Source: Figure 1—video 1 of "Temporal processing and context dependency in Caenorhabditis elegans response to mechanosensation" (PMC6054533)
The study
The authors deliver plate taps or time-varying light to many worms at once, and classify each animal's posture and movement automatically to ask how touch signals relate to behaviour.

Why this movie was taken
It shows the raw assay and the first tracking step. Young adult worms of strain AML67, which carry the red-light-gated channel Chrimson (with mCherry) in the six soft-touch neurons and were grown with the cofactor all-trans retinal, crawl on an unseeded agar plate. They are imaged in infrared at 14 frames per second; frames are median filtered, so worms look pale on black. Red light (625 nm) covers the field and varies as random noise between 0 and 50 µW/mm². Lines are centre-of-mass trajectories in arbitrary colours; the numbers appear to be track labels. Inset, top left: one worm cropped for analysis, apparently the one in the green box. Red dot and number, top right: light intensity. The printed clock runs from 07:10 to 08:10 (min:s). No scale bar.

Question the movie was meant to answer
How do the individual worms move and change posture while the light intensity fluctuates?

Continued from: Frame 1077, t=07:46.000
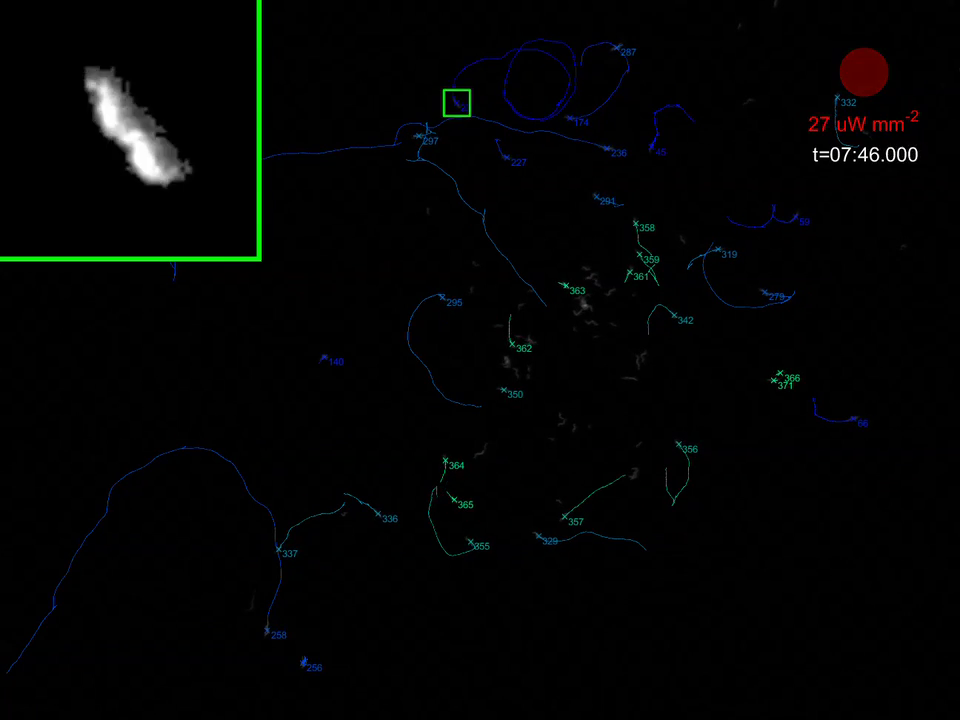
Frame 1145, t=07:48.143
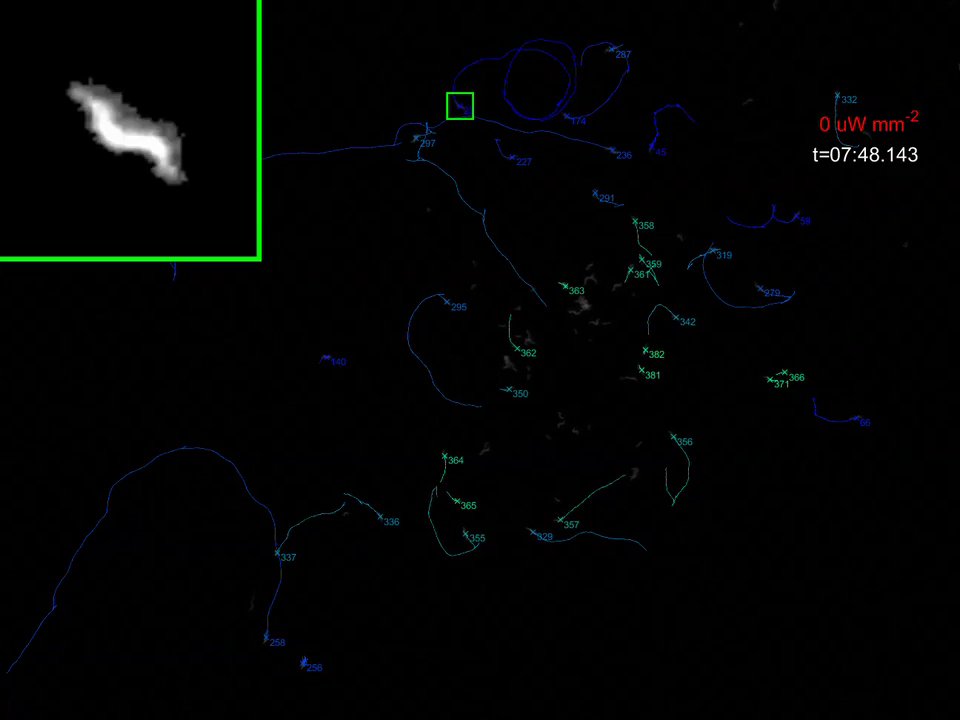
The boxed worm has recovered its forward wave, now with little light driving the touch neurons. The hook at its presumed head passes back to mid-body as the front extends, then the head swings the other way and a new bend forms behind it. It gains about 0.3 body length in 2.1 s, a speed of 0.13 body lengths per second, matching the pace before the pause.

Light fell from 39 to 2 µW/mm² within about 0.2 s and then stayed near zero apart from two flickers of 15–23, so the motor circuit needs little or no ongoing Chrimson drive to run this rhythm. In other work, B-type motor neurons sense bending and pass it tailward. The worm had already restarted while the light was still at 50, so release from bright-light suppression is a poor explanation for this recovery.

Worm 279 continues on a path separating from its old trail, favouring forward crawling after a turn over one long reversal. Worm 355 moved further back on a diverging path, while 236, 258, 329, 356 and 357 advanced, so darkness evoked no common response.

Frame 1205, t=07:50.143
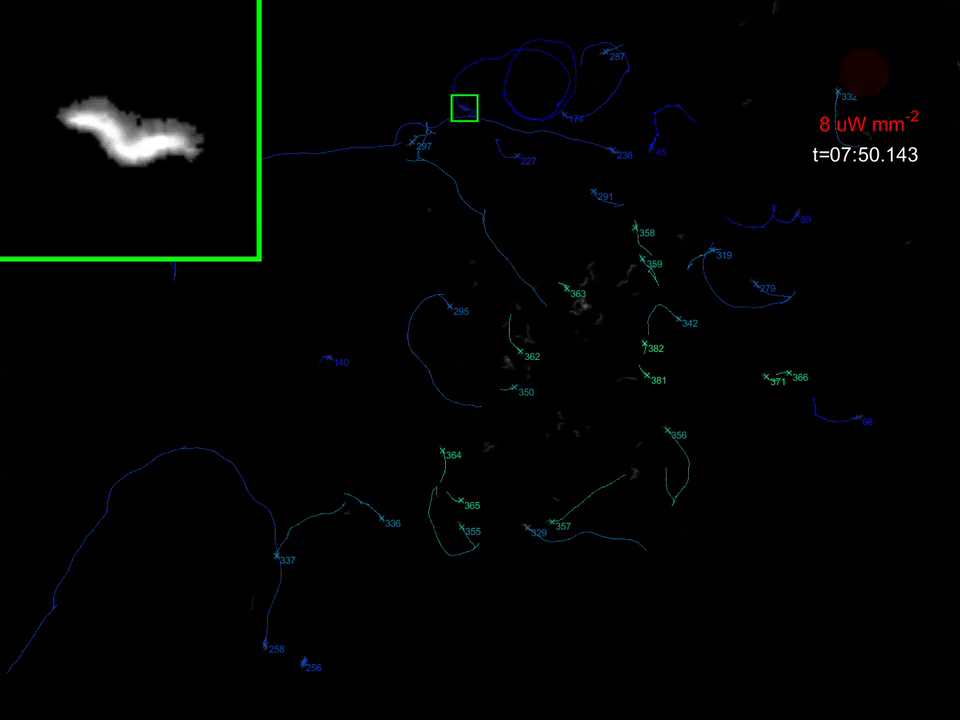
The boxed worm keeps crawling forward as flickering light returns, with the head-to-tail wave continuing and speed up to 0.16 body lengths per second. The presumed head swings across, and the bend behind it deepens and travels back to mid-body. The head then straightens along a turned heading, and its tip starts to bend back. It gains about a third of a body length in 2.0 s, slightly faster than in near-darkness, so this rhythm needs neither darkness nor steady light.

The light rose to 34 µW/mm², fell to zero, reached 43 for about half a second, then dropped to zero and ended near 7. The head swing began as light returned, but the rhythm already predicted it. Chrimson drive this brief does not visibly disturb the forward circuit.

Worm 358 moved back along its trail by about a third of a body length, probably a reversal, while 258, 329, 356 and 357 advanced. Worm 355 continues along its diverging path, which favours forward crawling after reorientation. Track 361 ended beside 359, perhaps after contact; 366 and 371 are separating.

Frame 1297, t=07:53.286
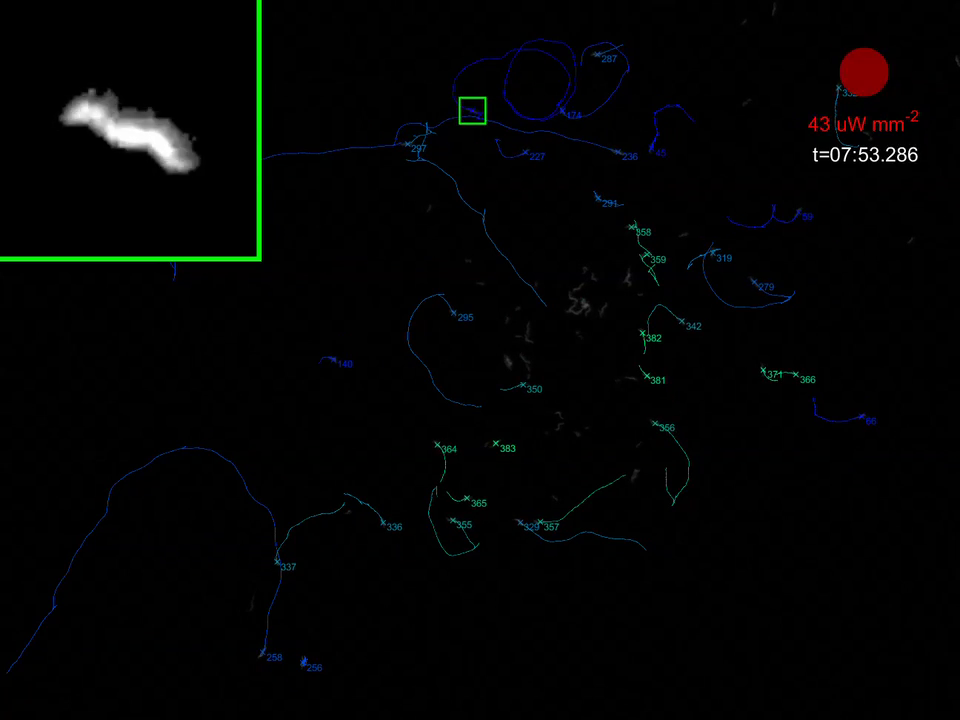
The boxed worm keeps crawling forward, and its undulations now come faster. A bend forms as the presumed head dips, then runs tailward while the opposite bend follows; a nearly matching body shape returns after about 2.5 s, against 3–3.5 s before the pause. The worm gains roughly half a body length in 3.1 s. Its speed, 0.165 body lengths per second, is about a third above its earlier 0.12, so each wave still carries it about 0.4 body length: the quicker rhythm simply moves it faster.

The light stayed at 0–13 µW/mm² while the rhythm quickened, then flickered up through 34 to 43. Faster waves under weak touch-neuron drive would fit suppression by strong light, but rhythm also varies spontaneously, and any response to the final rise may not yet show.

Worm 291 moved back along its recent path by about half a body length, probably a reversal, begun before that rise. Meanwhile 258, 329, 355, 356 and 357 advanced. Tracks 362 and 363 ended near the crowded centre, probably from contacts.

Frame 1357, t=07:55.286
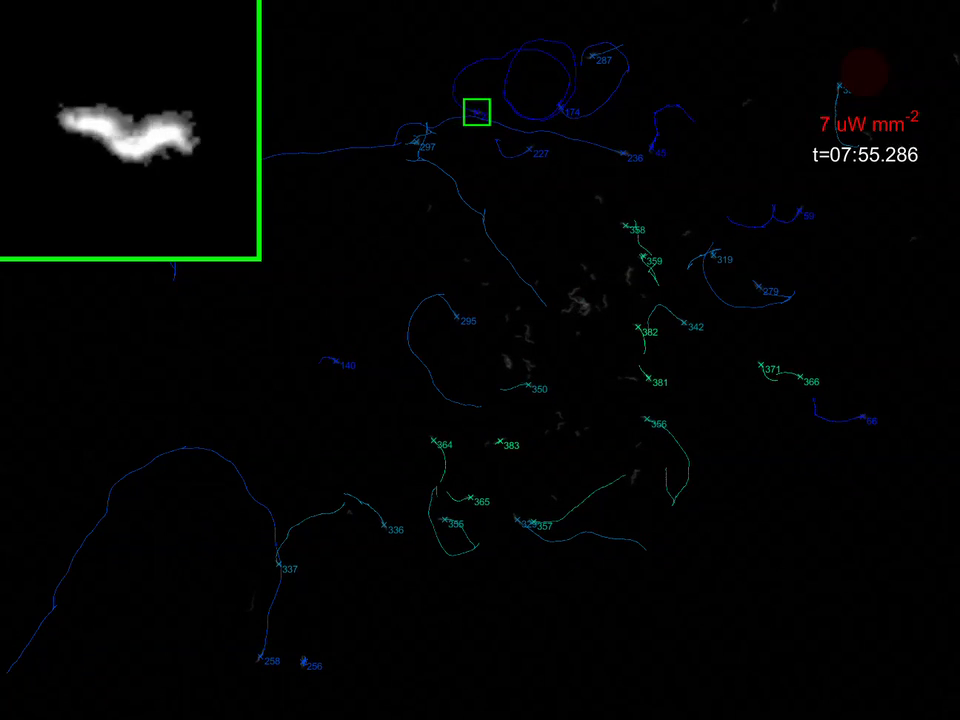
The boxed worm keeps crawling forward at a slightly slower rhythm. The presumed head swings to the opposite side within about a second, and the bend behind it sharpens and travels to mid-body. The head tip then starts to dip again. Successive head bends are now about 2.6 s apart, still quicker than before its pause, and the worm gains a little under a third of a body length in 2.0 s. Rhythm and speed ease together, as expected if each wave carries the body a similar distance.

The light fell from 43 µW/mm² to 13, rose to 35, then fell to 7. The slower rhythm follows somewhat stronger touch-neuron drive, compatible with mild suppression, but ordinary variation could explain it.

Worm 291, after its reversal, curls into a tight fold at about 07:54 just as its track ends, then starts to open: a probable deep turn. Worms 279 and 297 each shifted back along their recent paths, probably brief reversals, while 236, 258, 329, 355, 356 and 357 advanced. Worm 358 is leaving its old trail sideways, suggesting reorientation after its reversal.

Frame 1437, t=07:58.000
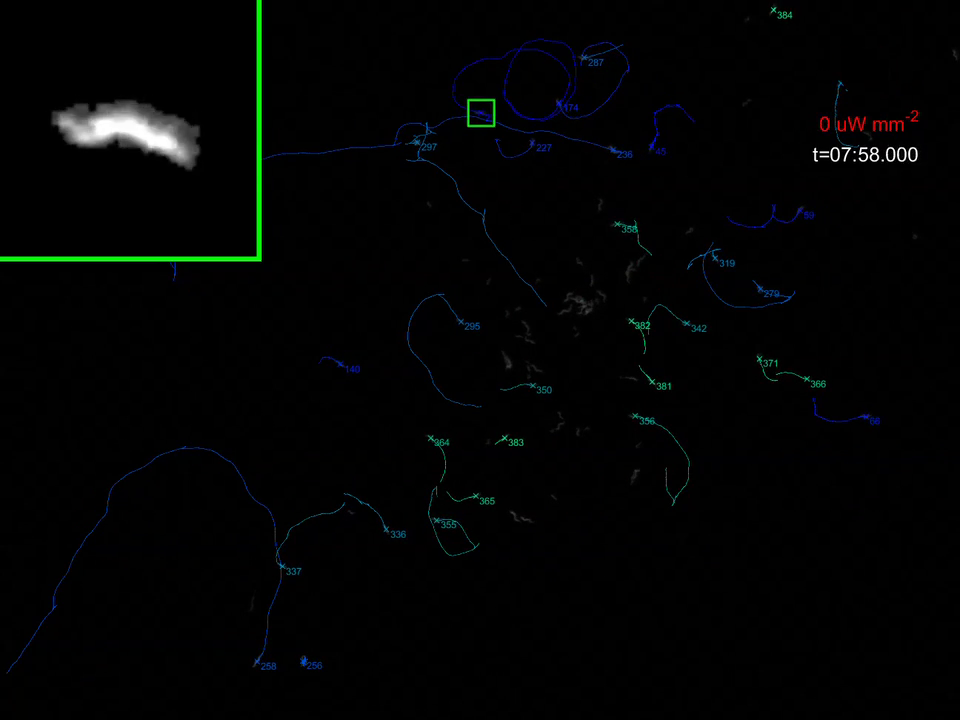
The boxed worm keeps crawling forward, a little more slowly. The upward-arching bend behind its presumed head passes back to mid-body, covering about a third of the body length in 2.7 s, while the animal advances by nearly as much. The bend drifts back only slightly over the agar as the body slides through it, which is how sideways pushing becomes thrust. An opposite bend forms behind the head but stays shallow and has largely flattened by the end, when the head dips again and leaves a broad arch. As the bends weaken, speed eases from about 0.13 to 0.08 body lengths per second near 07:57, then picks up.

The light rose from 7 to 47 µW/mm², fell through 33 to 14–25, then reached zero. The dip in speed overlaps the peak, but its size is within this worm's ordinary variation.

Worm 236, previously advancing, backed along its trail by about half a body length, probably a reversal. The worm that had been 291 unfolds and straightens at a steep angle to its old path, so its reversal and fold ended in a new heading. Worms 258, 355, 356 and 358 advanced. Tracks 329 and 357 ended together as the two worms met.

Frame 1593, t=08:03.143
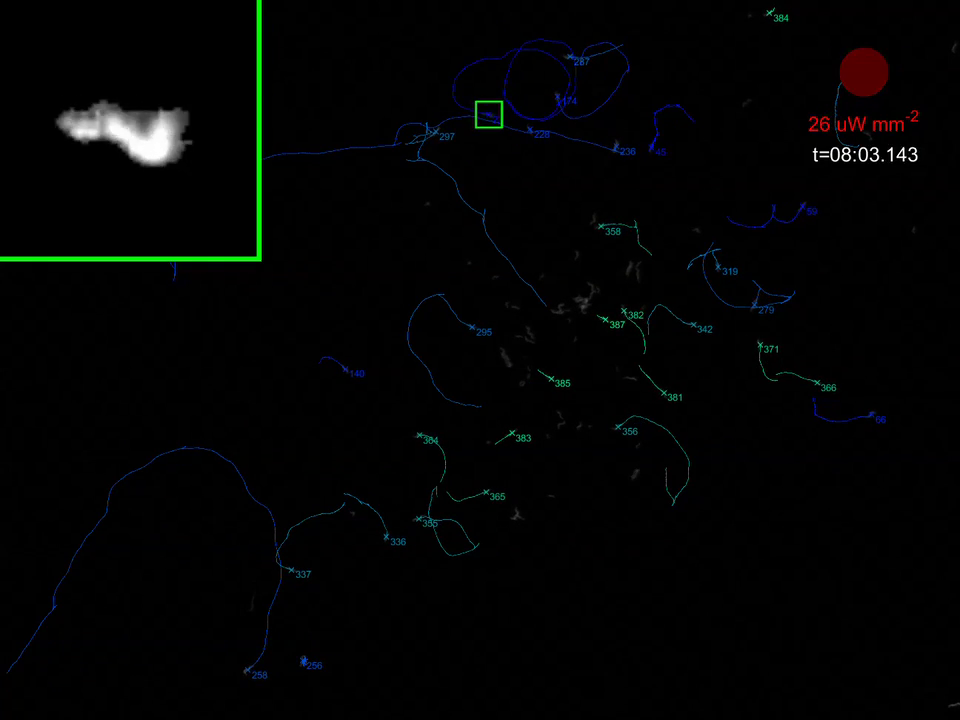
The boxed worm crawls forward, nearly stops for about a second, then moves off again. Its presumed head dips, and the opposite bend follows; the head then dips again about 3 s later into a deep hook. From about 07:61 that hook hardly moves along the body, and speed falls from 0.12 to about 0.02 body lengths per second near 08:01.6. By 08:02.2 the worm is moving at 0.12 again, and the head swings up into a strong bend of the opposite sense. It gains half a body length in 5.1 s, with no reversal.

The light reached 50 µW/mm² at 07:59.3, fell to 1 near 08:00.9, then stayed close to 50 from about 08:01.3 to 08:02.9. Slowing began while the light was near zero, deepened as it came on, and ended while it was still on. As in the longer pause before 07:46, the bright spell neither started the slowing nor held it, which argues against simple suppression by touch-neuron drive.

Worm 279 left its recent path at a sharp angle, suggesting that its brief reversal ended in a turn. Worm 236 barely moved after backing, whereas 258, 355, 356 and 358 advanced. Responses remain individual.

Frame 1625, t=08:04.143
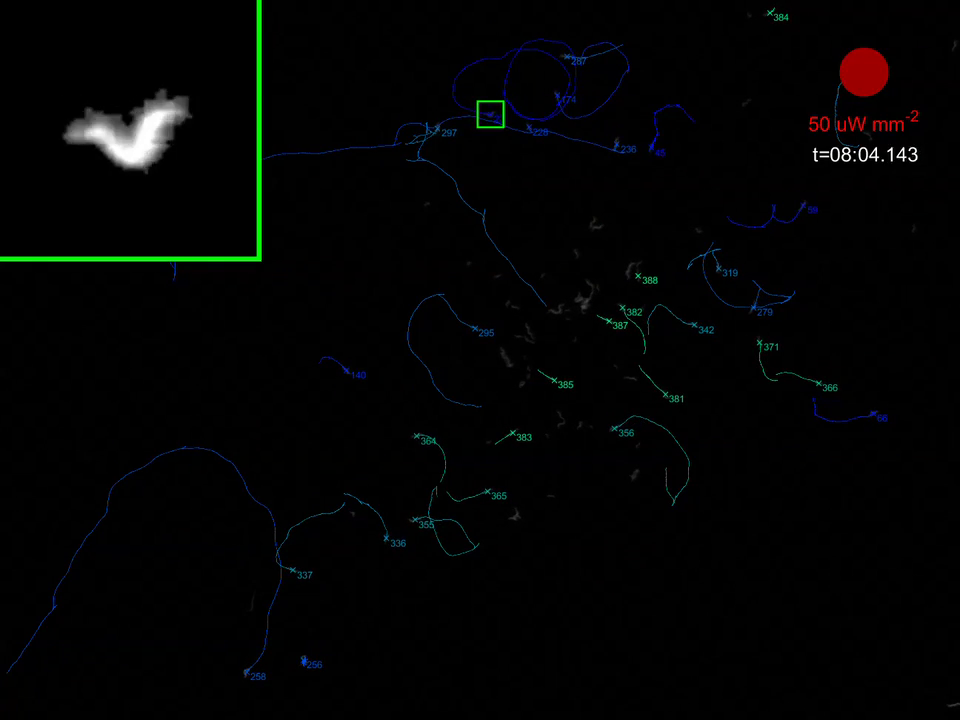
The boxed worm is still crawling forward, and the deep front hook proves to be another propulsive bend. In 1.0 s the bend moves from the front quarter to about mid-body, while the presumed head extends forward from it and its tip begins to level off. The animal advances by only about an eighth of its length, less than the bend travels along it, so the bend also drifts back over the agar and part of the wave is lost as slip.

The light rose from 29 to 50 µW/mm², dipped to 37 and returned to 50, yet the wave neither stalled nor reversed. One second is too short to exclude a delayed response.

Worms 355, 356 and 387 also advanced slightly, 236 and 279 moved little, and no common reversal appears. Track 358 ended as this worm ran into another one and the two bodies touched, so contact explains that loss.

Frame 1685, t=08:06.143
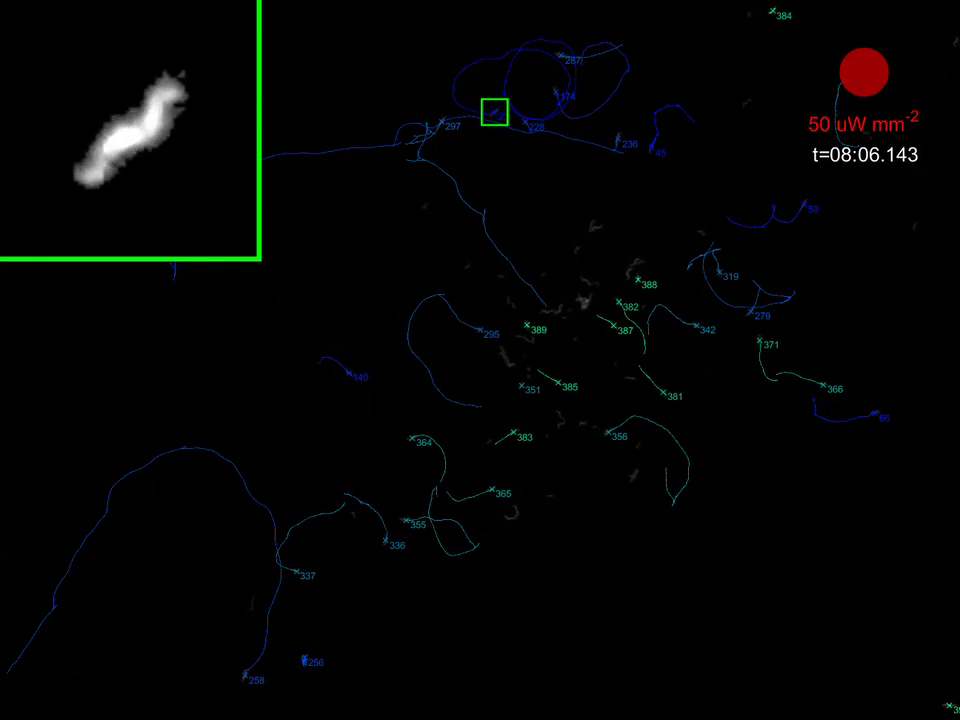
The boxed worm is still crawling forward, and its deep bend has now passed almost out at the tail. The bend travels from mid-body into the rear and flattens there within about 2 s, while the opposite bend follows it past mid-body and the presumed head swings up, starting another bend in the original sense. Head bends in this sense are now little more than 2 s apart, quicker than usual. The animal gains roughly 0.3 of a body length, and its speed rises to about 0.18 body lengths per second.

The light stayed at 50 µW/mm² for most of the interval, with one dip to 17. The new head swing follows its return, but the rhythm already predicted it. Speeding up in mostly bright light is the opposite of suppression. Posterior touch drive could in principle promote acceleration, but tail illumination did not raise sprints in this strain in other work (PMC8827482), so spontaneous variation is at least as likely.

Worms 355, 356 and 387 advance by about half a body length, with no shared reversal.

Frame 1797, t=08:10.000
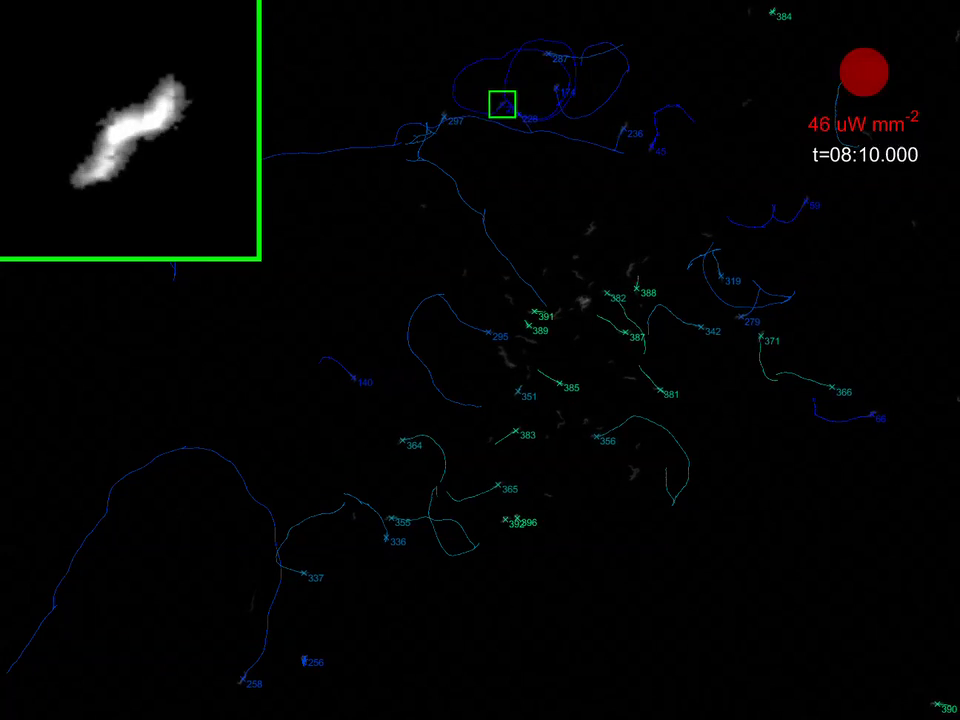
The boxed worm keeps crawling forward and ends with its fastest rhythm. Its presumed head leads throughout, while shallow bends form behind it and run toward the tail. Head bends in the same sense return about every 2.1 s, against 3–3.5 s before its long pause. The animal gains about 0.6 body length in 3.9 s, around 0.17 body lengths per second and among its highest speeds, so each shallow wave yields slightly less progress but the quicker rhythm more than makes up for it.

This quickening comes in mostly strong light, near 50 µW/mm² with brief dips to about 27–35. The earlier fast spell occurred in weak light, so brightness does not predict this worm's rhythm, which favours spontaneous variation in the forward circuit.

Worm 236 now leaves its old trail at a steep angle, suggesting its reversal ended in reorientation. Worms 355, 356, 364 and 387 advance. With no shared reversal, any light effect here is probably a change in probability, measurable only across many animals and stimuli.

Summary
In these worms, travelling waves of body-wall muscle contraction drive crawling, and red light can open Chrimson in all six touch neurons, so pathways favouring reversal and forward acceleration are probably driven together. The boxed worm made little progress until about 07:14, then crawled forward for the rest of the movie by sending bends from its presumed head to its tail. Its rhythm quickened from over 4 s per cycle at first, through 3–3.5 s, to about 2 s at the end. It nearly stalled near 07:21, paused around 07:43–07:45 and slowed sharply near 08:01.5, each time holding a bend and then resuming. It never visibly reversed, even under 2 s of light at 50 µW/mm², and its heading curved round by a little more than half a turn. Other worms probably reversed at different times, including 328 (07:12), 356 (07:27), 359 (07:34), 358 (07:48) and 236 (07:56), while neighbours advanced under the same light. Weak light sensitivity, habituation or opposing touch inputs could explain the missing common response. In other work combined head and tail illumination raised reversals and this strain seemed comparatively insensitive (PMC8827482), which makes full cancellation the least likely.

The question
Partly. The movie shows how individuals moved: the boxed worm kept a head-to-tail wave with pauses, 258 ran on for the whole minute, 236 advanced (07:10–07:55) then backed and left its trail, and 256 stayed nearly in place. Posture is well resolved only for the boxed worm, as in the insets at 07:29.643, 07:55.286 and 08:10.000, though deep folds can be seen in others (290 near 07:31, 291 near 07:54). The movie doesn't show that light caused any of these changes. The pause and the late slowing both began in dim light and ended while the light was still at 50, and fast waves came in weak and in strong light. Among the trackable worms, mean speed stayed near 0.13 body lengths per second with no common dip or reversal, and light before roughly 30 direction switches was no brighter than expected by chance. That is a small sample under constantly changing light, with no unlit or retinal-free control.

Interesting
1. Several worms curve persistently: the boxed worm and 174 bend their paths in opposite senses for about a minute. Each may have a steady dorsal or ventral bias, with handedness set by which side it lies on. The curving is clear, its cause a guess. Higher magnification would identify the ventral side, and head motor neuron imaging could test the bias.

2. The boxed worm's pauses keep a bend frozen in place and then continue forward without a reversal. This resembles an active stop that holds muscle tone, as reported for the RIS neuron (PMC6736843), but could be ordinary slowing. Confidence is low, from one worm. RIS calcium imaging, or the same assay in worms lacking RIS, would test it.

3. Probable reversals in 236, 279, 328, 355, 356 and 358 preceded new headings, and 328 and 291 bent sharply or folded just after backing. Reversal and turning may form a linked sequence even under this stimulus. Confidence is moderate, because head and tail are poorly resolved in these worms. Tracks also tend to end at such folds, so turns may be undercounted. Posture tracking through the fold, with matched unlit and retinal-free controls, would test whether light changes the linkage.

